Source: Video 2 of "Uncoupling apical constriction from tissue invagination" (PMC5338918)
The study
The authors use the Drosophila embryonic salivary gland, which starts as a flat sheet of epithelial cells on the embryo surface and becomes an internal tube. They ask how narrowing of the cells' outer (apical) surfaces is controlled, and what it contributes to invagination and tube formation, using mutants, overexpression and live imaging.

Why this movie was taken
It is part of the description of Rho kinase (Rok), a regulator of non-muscle myosin II, in normal glands. A living wild-type embryo at the time of gland invagination carries a ubiquitously expressed GFP-tagged Rok (Rok-GFP, shown in grey; brighter means more Rok). The top panel shows the gland region; the bottom panel is for a single gland cell, which appears only as a tiny crop in its upper left corner, the rest being black. Each frame is a single confocal section, so signal can move out of focus. Frames are 20 s apart, for 6.67 min (clock printed). Scale bar 10 µm. The paper's figures place anterior left and dorsal up; this is not stated for the movie.

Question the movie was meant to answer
How is Rok distributed in gland cells during invagination, and does its distribution change over minutes?

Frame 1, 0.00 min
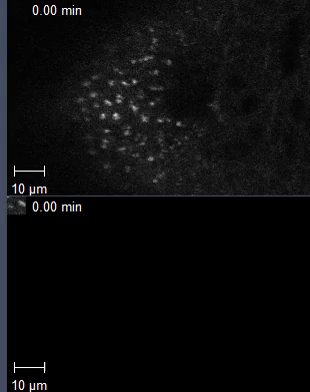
The salivary gland placode is a sheet of polarised epithelial cells that folds inward to make a tube, beginning at a pit that in normal glands forms dorsally and posteriorly [PMC6089598]. Cells near the pit shrink their apical surfaces. In this pathway, active Rho1 recruits and activates Rok at the apical cortex, and Rok phosphorylates the myosin II light chain so that myosin pulls on actin. A medial actomyosin web, coupled to adherens junctions, can draw the whole apex inward, whereas junctional myosin tightens cell borders. The movie asks where Rok sits and how stable that pattern is over minutes.

At this moment the gland cells already hold Rok in compact apical foci, about 1–2 µm across and typically 3–4 µm apart. Many are probably apicomedial, since no mesh of cell borders shows between them, but without a membrane marker I can't assign each one to a cell centre or border; a few short streaks could be junctional. The foci adjoin a dark area roughly 15 µm wide, plausibly the invagination pit, whose cells have dropped below this single section. Cells beyond it show only faint, diffuse signal around unlabelled ovals about 5 µm across, probably nuclei. The section therefore seems to pass below their apices, so it can't show whether they too hold apical Rok. One frame can't show whether the foci pulse or persist.

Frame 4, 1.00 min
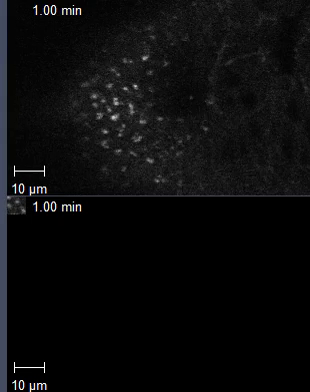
The gland cells keep Rok concentrated apically but continually rearrange it, which suggests that Rok binding and the underlying cortex turn over within tens of seconds. Several bright foci persist for the whole minute, so the tissue-level pattern is stable while its parts are not. In the single-cell crop, a compact Rok patch stretches into a streak by 0.67 min, then breaks into separate spots, nearly 4 µm apart, by 1.00 min. Elsewhere, a streak bordering the dark area condenses into one bright focus, and a broken, ring-like cluster gathers from dim signal by 0.67 min and remains.

This coalescing and dispersing fits a contractile medial actomyosin network, in which Rok could both drive myosin contraction and be swept along by it. Neither myosin nor cell outlines are visible, so contraction itself isn't shown. Some foci beside the dark area dim, either through Rok loss or because those apices leave the section, and one minute is too short to establish regular pulsing. Beyond the dark area, a faint, thin arc of Rok comes into view by 1.00 min, perhaps as the section depth changes.

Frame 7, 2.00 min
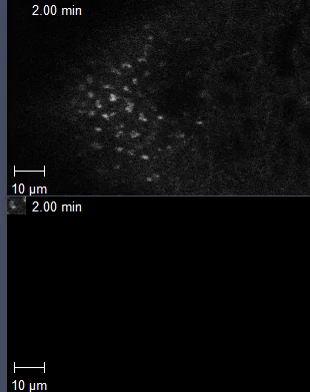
The gland cells keep remodelling their apical Rok, and the cropped cell now shows that dispersal can reverse: its separate spots give way to dim, scattered signal at 1.33 min, then gather into one compact focus at 1.67 min that lengthens by 2.00 min while staying bright. Its sideways shift is partly drift of the embryo through the fixed crop. Reassembly within about 20 s favours repeated local recruitment or clustering of Rok over one-way loss, though a single section and one cycle don't prove regular pulsing.

Neighbouring cells are probably out of step. Two adjacent foci merge into one bright cluster while a nearby cluster condenses by 1.67 min and then spreads, and the ring-like cluster tightens and reopens. If Rok tracks myosin activity, such asynchronous contractions could keep the tissue under tension.

Foci do not yet converge on the dark area. Gland foci and the cells beyond the dark area all shift the same way by about 1–2 µm, so this is mostly whole-embryo drift rather than tissue movement. One focus on the far margin brightens and moves nearly 3 µm along and toward the dark area after allowing for that drift.

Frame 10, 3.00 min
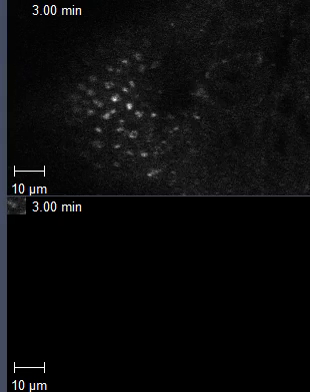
The gland cells keep gathering apical Rok into compact clusters without changing the overall pattern. Two neighbouring cells, about 5–6 µm apart near the dark area, start with lobed clusters that loosen and reshape, then condense almost in place into the brightest foci by 3.00 min. Condensation without much travel fits local inward flow or clustering on a medial network, though fresh recruitment could also contribute.

Other cells behave differently: the ring-like cluster opens into two parallel bars at 2.34 min and looks like a small ring again by 3.00 min. The cropped cell's Rok is still gathered at 2.34 min, so its cluster lasts about 40 s, and then it dims and scatters by 3.00 min. This second loss supports repeated remodelling, but not yet a regular period.

On the far margin, a diffuse cluster strengthens until 2.67 min, then spreads. A small focus on the near edge of the dark area fades at 2.67 min and returns 20 s later, as Rok disperses and regathers or the apex briefly leaves the section. Foci elsewhere at the gland's periphery show no shared dip, so a depth shift common to the whole gland is unlikely to explain the changes here.

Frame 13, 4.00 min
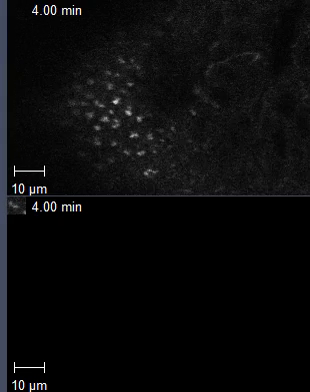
The gland cells hold Rok at their apices for different lengths of time, which argues against a shared pulse clock. Of the two cells with the brightest foci at 3.00 min, one keeps a compact focus throughout, while its neighbour's stretches by 3.34 min and recompacts by 4.00 min. The ring-like cluster opens and dims, then gathers into a short two-lobed bar, as an adjacent diffuse cluster tightens. In the cropped cell, scattered Rok re-forms a modest spot by 3.34 min, which lengthens into a streak by 3.67 min. Persistence alongside remodelling fits a medial Rok pool that is maintained while its network is rearranged.

A small focus at the edge of the dark area fades by 3.67 min, through Rok loss or descent of that apex.

Beyond the dark area, the thin Rok arc that has been visible as a fainter, often broken line since 1.00 min dims at 3.67 min and is now continuous and at its clearest, about 19 µm long and spanning several cell widths. A depth shift probably exposes more of it. It could be a supracellular junctional cable, known at the placode boundary [PMC7008249], or simply a fold cut edge-on.

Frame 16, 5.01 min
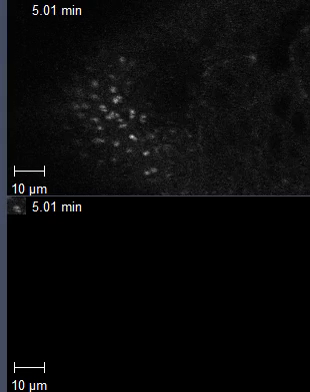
The gland cells swap which apices hold the most compact Rok, while the field of foci begins to thin dorsally. The two cells with the brightest foci at 3.00 min now loosen: one stays compact through 4.34 min and becomes lobed by 5.01 min, while its neighbour's focus elongates by 4.67 min and splits into two spots. A third focus beside the dark area opens into a C-shape. Meanwhile, about 8 µm away, a two-lobed bar condenses by 4.67 min and stays compact, and the cropped cell's Rok, weak at 4.34 min, gathers into a compact patch at 4.67–5.01 min.

These opposite changes among nearby cells are hard to explain by a uniform depth shift. They probably reflect local network contraction and relaxation, with Rok recruited or carried inward and then released. So even long-lived foci are temporary arrangements.

A focus on the far margin disappears after 4.34 min, and several dorsal foci dim by 5.01 min, while ventral foci keep their brightness. Depth change could explain these losses. The arc is weaker than at 4.00 min but can still be followed along most of its length, so it is a lasting structure, though its nature remains unresolved.

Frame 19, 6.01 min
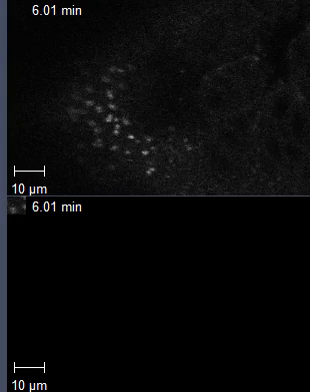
The gland cells keep cycling Rok between gathered and scattered states while the sheet pulls back from a widening dark area. The cropped cell's patch loosens by 5.34 min, reaches its weakest at 5.67 min, and re-forms as a smaller, dimmer focus by 6.01 min. That focus sits off-centre partly because the sheet has carried the cell across the fixed crop, and a neighbour's bright focus now enters at the crop's edge. This cell's deepest dips, at 1.33, 3.00 and 5.67 min, are unevenly spaced, so the remodelling is repeated rather than clock-like. In the ventral-most bright cell, two lobes about 2.4 µm apart draw together to about 1 µm by 5.67 min; nearer the dark area, a cluster stretches into a bar by 5.67 min, then re-forms as a compact cluster beside a small spot. Both fit medial network flow, though local binding could mimic it.

The C-shaped focus disappears by 5.34 min, and its neighbour moves about 3 µm away from the dark area. Dorsal and central foci shift about 2 µm ventrally and nearly 2 µm away from the dark area, while ventral foci move less and the cells beyond the pit barely move, so whole-embryo drift can't explain it. Apices probably descend into a widening pit, but a changing section through curved tissue could look similar. The arc hardly changes.

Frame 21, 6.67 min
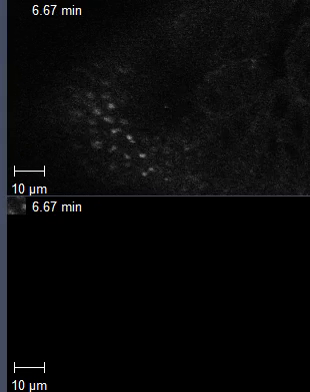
The gland cells still remodel Rok, but fewer and fewer foci remain in the section: the dorsal ones have almost all gone, those near the dark area have weakened, and the ventral ones stay bright. The epithelium beyond the pit dims by less than a tenth over the movie, so bleaching explains little of this. Apices there probably tilt or descend out of the section as the dark area spreads, though local Rok loss would look similar.

Near the dark area, two spots about 2 µm apart merge into one bright focus by 6.34 min, which then stretches into a short bar. The ventral-most bright cell does the reverse: its two lobes, recently drawn together, separate from about 1.7 to 2.9 µm, so that gathering was reversible. The cropped cell keeps a weak but compact focus, displaced toward the crop's edge as the sheet moves.

Across 6.67 min, cells that stay in the section keep apical Rok, which repeatedly clusters and disperses, out of step between cells. That fits a dynamic, probably medial Rok pool driving myosin and being moved by its network. In other salivary placodes, medial myosin oscillates with cycles averaging about 2–3 min [PMC4064686], so this movie spans only a few. Without membrane or myosin markers, it can't show that each gathering constricts an apex.

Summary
Salivary gland cells fold inward from a pit as their apical surfaces shrink. From other work, Rho1 recruits Rok to the apical cortex, where Rok activates myosin. Here, gland cells hold Rok-GFP in compact apical foci from 0.00 min. Individual foci gather, stretch, split and re-form within 20–60 s. The cropped cell's Rok splits by 1.00 min, is gathered from 1.67 to 2.34 min, scatters by 3.00 min, is compact again at 4.67–5.01 min, and dips at 5.67 min before a weaker focus returns by 6.01 min. Neighbours are out of step: two adjacent cells have the brightest foci at 3.00 min and loosen by 5.01 min as a nearby bar condenses. This probably reflects Rok recruitment to, and movement with, a contractile medial network. From about 4–5 min the dark area, probably the pit, widens as nearby foci pull back from it. Foci in the section fall from about 40 to 16 over the movie: dorsal ones vanish and pit-edge ones weaken, while ventral ones stay bright. Apices probably tilt or descend out of the section. Neither myosin nor apical area is visible, so constriction is inferred.

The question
Partly answered. Rok is concentrated in apical foci across the gland region rather than spread evenly, as 0.00 min already shows. Cells beyond the pit are apparently cut below their apices, so they are not a fair comparison. Rok's distribution does change over minutes: clusters coalesce and disperse reversibly, best seen in the cropped cell (1.00–3.00 and 4.34–6.01 min) and in the adjacent cells near the pit (3.00–5.01 min). The ventral foci persist throughout, but most of the dorsal field leaves the section by 6.67 min. The spacing and compactness of the foci, and the lack of a border mesh, suggest an apicomedial pool, but without a membrane marker the medial and junctional shares cannot be measured. Single sections also mix real Rok loss with depth change; bleaching is minor. The crop is a fixed window about 6 µm wide through which the cell drifts, so movement off-centre in it is not dispersal. Its few uneven dips don't establish a period; the average myosin cycle of about 2–3 min in this tissue [PMC4064686] would allow only two or three cycles here.

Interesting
1. Neighbouring cells remodel Rok out of step (3.00–5.01 min). Staggered contractions could keep the sheet under tension while single cells relax. Asynchrony is fairly certain; its mechanical role is a guess. Image Rok, myosin and membranes together in z-stacks, and cross-correlate Rok compactness with apical area within and between cells.

2. Rok clusters often pass through lobes, short bars or rings before condensing, and two spots about 2 µm apart merge near the pit by 6.34 min. Separate Rok patches may be swept together by cortical flow. Confidence is moderate, since local binding could look the same. Track Rok with actin at 1–2 s intervals, photobleach single foci, and inhibit myosin without blocking Rok binding.

3. A thin Rok arc, about 19 µm long, lies beyond the pit from about 1.00 min to the end, clearest at 4.00 min. Its persistence while foci turn over suggests a stable structure: a supracellular cable resisting or guiding the folding tissue, or a fold cut edge-on. Confidence in either is low. Z-stacks with E-cadherin would locate it, and laser cuts would test tension.

